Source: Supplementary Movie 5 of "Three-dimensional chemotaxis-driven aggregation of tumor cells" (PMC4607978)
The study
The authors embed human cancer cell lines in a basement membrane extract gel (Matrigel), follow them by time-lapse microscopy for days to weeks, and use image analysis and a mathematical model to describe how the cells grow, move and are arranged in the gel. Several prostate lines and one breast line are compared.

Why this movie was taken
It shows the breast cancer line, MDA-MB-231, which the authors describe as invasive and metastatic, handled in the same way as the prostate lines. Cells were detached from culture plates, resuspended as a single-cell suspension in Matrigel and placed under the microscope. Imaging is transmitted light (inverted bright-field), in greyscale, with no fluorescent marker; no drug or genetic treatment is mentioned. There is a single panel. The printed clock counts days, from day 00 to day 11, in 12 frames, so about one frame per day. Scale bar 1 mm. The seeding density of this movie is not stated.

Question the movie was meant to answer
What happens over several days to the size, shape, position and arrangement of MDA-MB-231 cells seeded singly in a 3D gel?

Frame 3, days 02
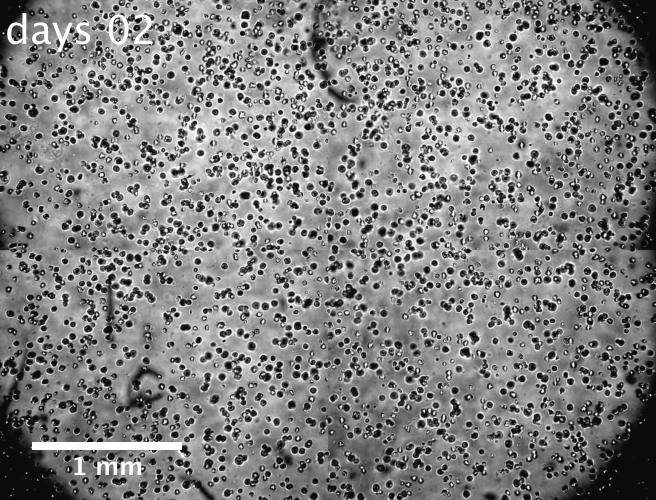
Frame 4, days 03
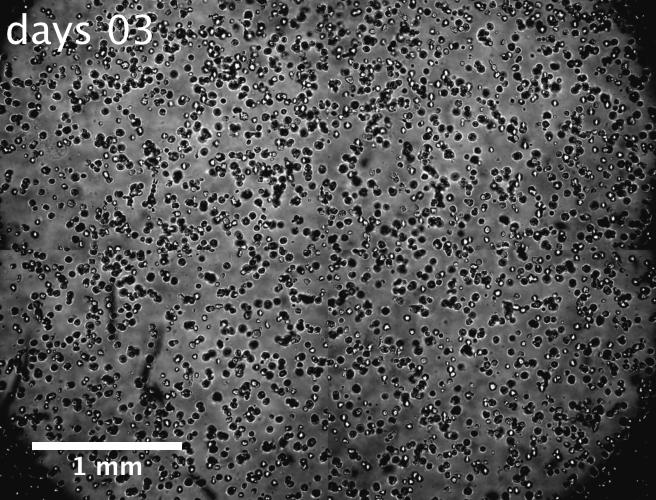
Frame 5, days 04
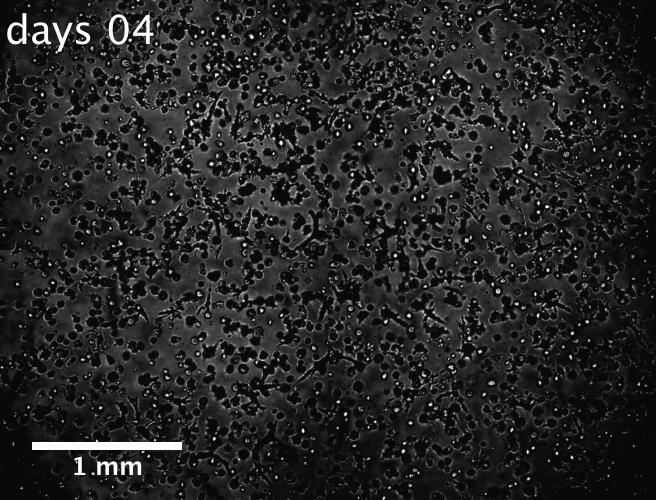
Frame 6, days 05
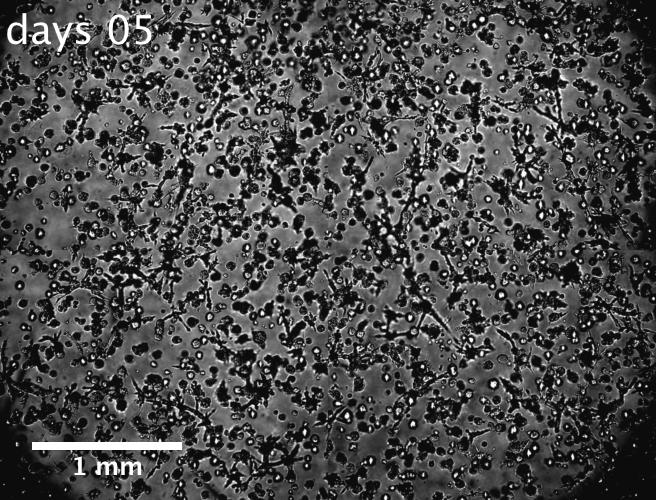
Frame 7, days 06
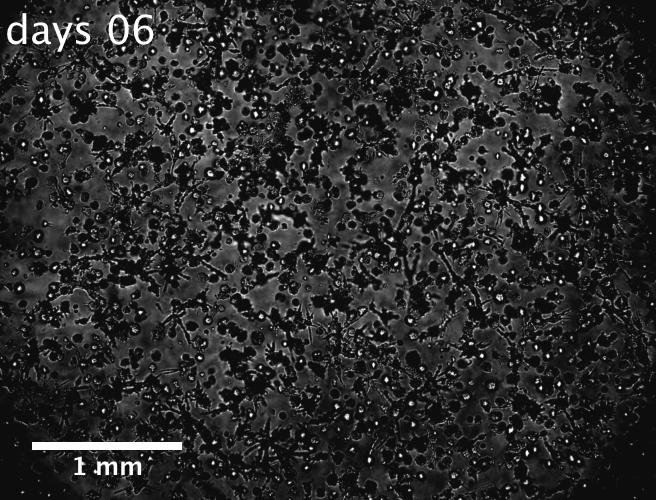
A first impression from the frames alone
Population-wide change from in-place growth to protrusion within about one day, after about three days of confinement. Through day 03 nearly all cells are round bodies that keep their sites and enlarge. On day 04 spindles and thin processes are present across the field, and by day 05 there are spiky clusters and strands. For an invasive line, both the delay and its abrupt field-wide end need an explanation. Possible causes (inference) are a threshold in secreted factors or local density, matrix softening, or arrival at a stiff base. The notes cite a similar delay of about 95 hours in other tumorigenic lines. An important caveat is that illumination drops on day 04 and round bodies become more bright-centred, so a shift of focal plane toward a layer of spread cells could make the change look sharper. It is unlikely to create all of it, because spreading continues and grows under the brighter day 05 view.

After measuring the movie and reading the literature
Breast cancer cells sprout after days of rounding
Breast cancer cells set singly in a gel stay round for about three days, and then, mostly within one day, thin arms and joined strands appear in almost every part of the single field filmed, much as already described for other tumour cells in the same kind of gel.

What caused the change was not tested, and could not be from these movies: there is one field, one plane and one density. What can be said is what happened.

MDA-MB-231 cells are usually described as invasive, yet in this gel they begin as round bodies. Of the bodies detected on day 01, 64% have a partner within two pixels on day 02 (chance 6%); later intervals give 49%, 32% and 23%, so sites are kept only at first. By days 04-05 there are tapered cells, spiky clusters and branched strands.

The step is real and field-wide in this field. In contrast-matched frames, 0, 4, 18, 53 and 54 of 54 tiles exceed the day-01 maximum of line signal on days 01 to 05. In day-masked random patches I saw clear protrusions in 0, 0, 0, 5 and 7 of 12; masking was imperfect. A few forerunners on day 03 and the rising line signal mean it is not a perfectly sharp switch, and many bodies stay round to day 06. Darker, higher-contrast imaging on day 04 exaggerates it, but degrading day 04 to day-03 contrast leaves over 300 segments, while sharpening day 03 gives at most 179. Protrusions at other depths cannot be excluded. The clock may be a day behind the paper's own labels.

On cause, a stiff base is unlikely, because a cell-free gel layer lies beneath; build-up in the medium is unlikely, because it was replaced daily. Gel ageing alone fits poorly with DU145 and LNCaP staying round for 16 days. Preformed PC3 clusters protrude in one to two days, single PC3 cells only after about twelve, which suggests cluster state matters. Tiles that began denser have slightly more line signal on days 03 and 04 (p 0.014, 0.009), but not on the other four days tested, and neither value passes strict correction. Growth to a crowded, remodelled state is my best guess at 45%; an intrinsic timer, at 30%, fits the field-wide step equally well.

The source paper says protrusions allow aggregation after several days, extends this to MDA-MB-231 and shows round cells at '3 d' and spiky ones at '6 d' in SI Fig. 2C. Main Figs 1-4 do not time it. PMC4366230 reports in-place multiplication for 95 h and protruding cells after 100 h in other tumorigenic lines. What remains new is the daily timing in one MDA-MB-231 field, a further case of a known staged behaviour.

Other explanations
1. Intrinsic time programme, or recovery from trypsin and rounding, independent of neighbours (30%). For: 53 of 54 tiles changed by day 04; another tumorigenic line changes after 95-100 h, called possibly programmed by its authors. Against: the weak density correlation and the early response of preformed PC3 clusters.

2. Focal-plane or display change as the whole cause (7%; a likely contributor). For: mean grey falls 94 to 43 on day 04 and contrast rises; single-plane view. Against: contrast matching, blur and sharpening, masked patches on the brighter day 05 (7 of 12 clear), and persistence. Earlier protrusions at other depths are not excluded.

3. Bulk gel ageing (7%). Against: DU145 and LNCaP stay round for 16 days; those are other lines and sparser.

4. Threshold of a factor in the shared medium (8%). For: the field-wide step; in this paper PC3 conditioned medium attracts PC3 cells (Fig. 4A). Against: medium replaced daily, and PC3 medium loses its effect on 3- to 4-fold dilution (Fig. 4B). Local gradients in the gel remain possible.

5. Arrival at a stiff base (3%). Against: the cell layer lies on a cell-free gel layer. Depth was not measured.

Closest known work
Nearest, opened: PMC4366230. MB-435-Br1 cells multiply in place in Matrigel for the first 95 h; protruding probe and facilitator cells emerge only after 100 h and drive coalescence; the breast-tumour line MoVi10 moves and coalesces after 100 h; non-tumorigenic MCF-10A aggregates do not coalesce. Same: in-place growth, then protrusion and joining at about four days. What is left as new: the daily timing in MDA-MB-231, in one field.

PMC6590889 (opened): MDA-MB-231 in Matrigel, minimal aggregation at 24 h and medium aggregates at 72 h over control fibroblasts, faster with activated fibroblasts. Differs: co-culture; the passages read give no protrusion timing.

PMC3848934 (opened): BMP4 makes MDA-MB-231 stellate in overlay Matrigel, reversed by an MMP inhibitor. Differs: added factor, overlay.

PMC13768457 (opened): MDA-MB-231 spheroids reorganise before invading; morphology differs between focal planes. Differs: preformed spheroids.

PMC5338862 and PMC2829039: abstracts only; approximately 100 h delay in breast lines, and round, grape-like and stellate classes of breast lines.

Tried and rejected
- Display contrast as sole cause: rejected by contrast matching, degradation and sharpening.
- My earlier 'graded over days 02-05' reading: weakened by masked patches (0 of 12 on day 03, 5 of 12 on day 04) and narrowed to forerunners plus a main step.
- Contrast-scaled threshold: low and irregular (3, 13, 25, 37, 14 on days 02-06), does not show a plateau; not relied on.
- Detector on DU145 and LNCaP: rises with smooth spheroid size, so it is not valid for late days.
- Object counts after day 04: dominated by threshold merging, not used as aggregation rate.
- Density dependence: weak, 2 of 6 days nominally significant, none after strict correction under the shift null.
- Day 00: barely correlated with day 01 and about 12 px off, excluded from matching.

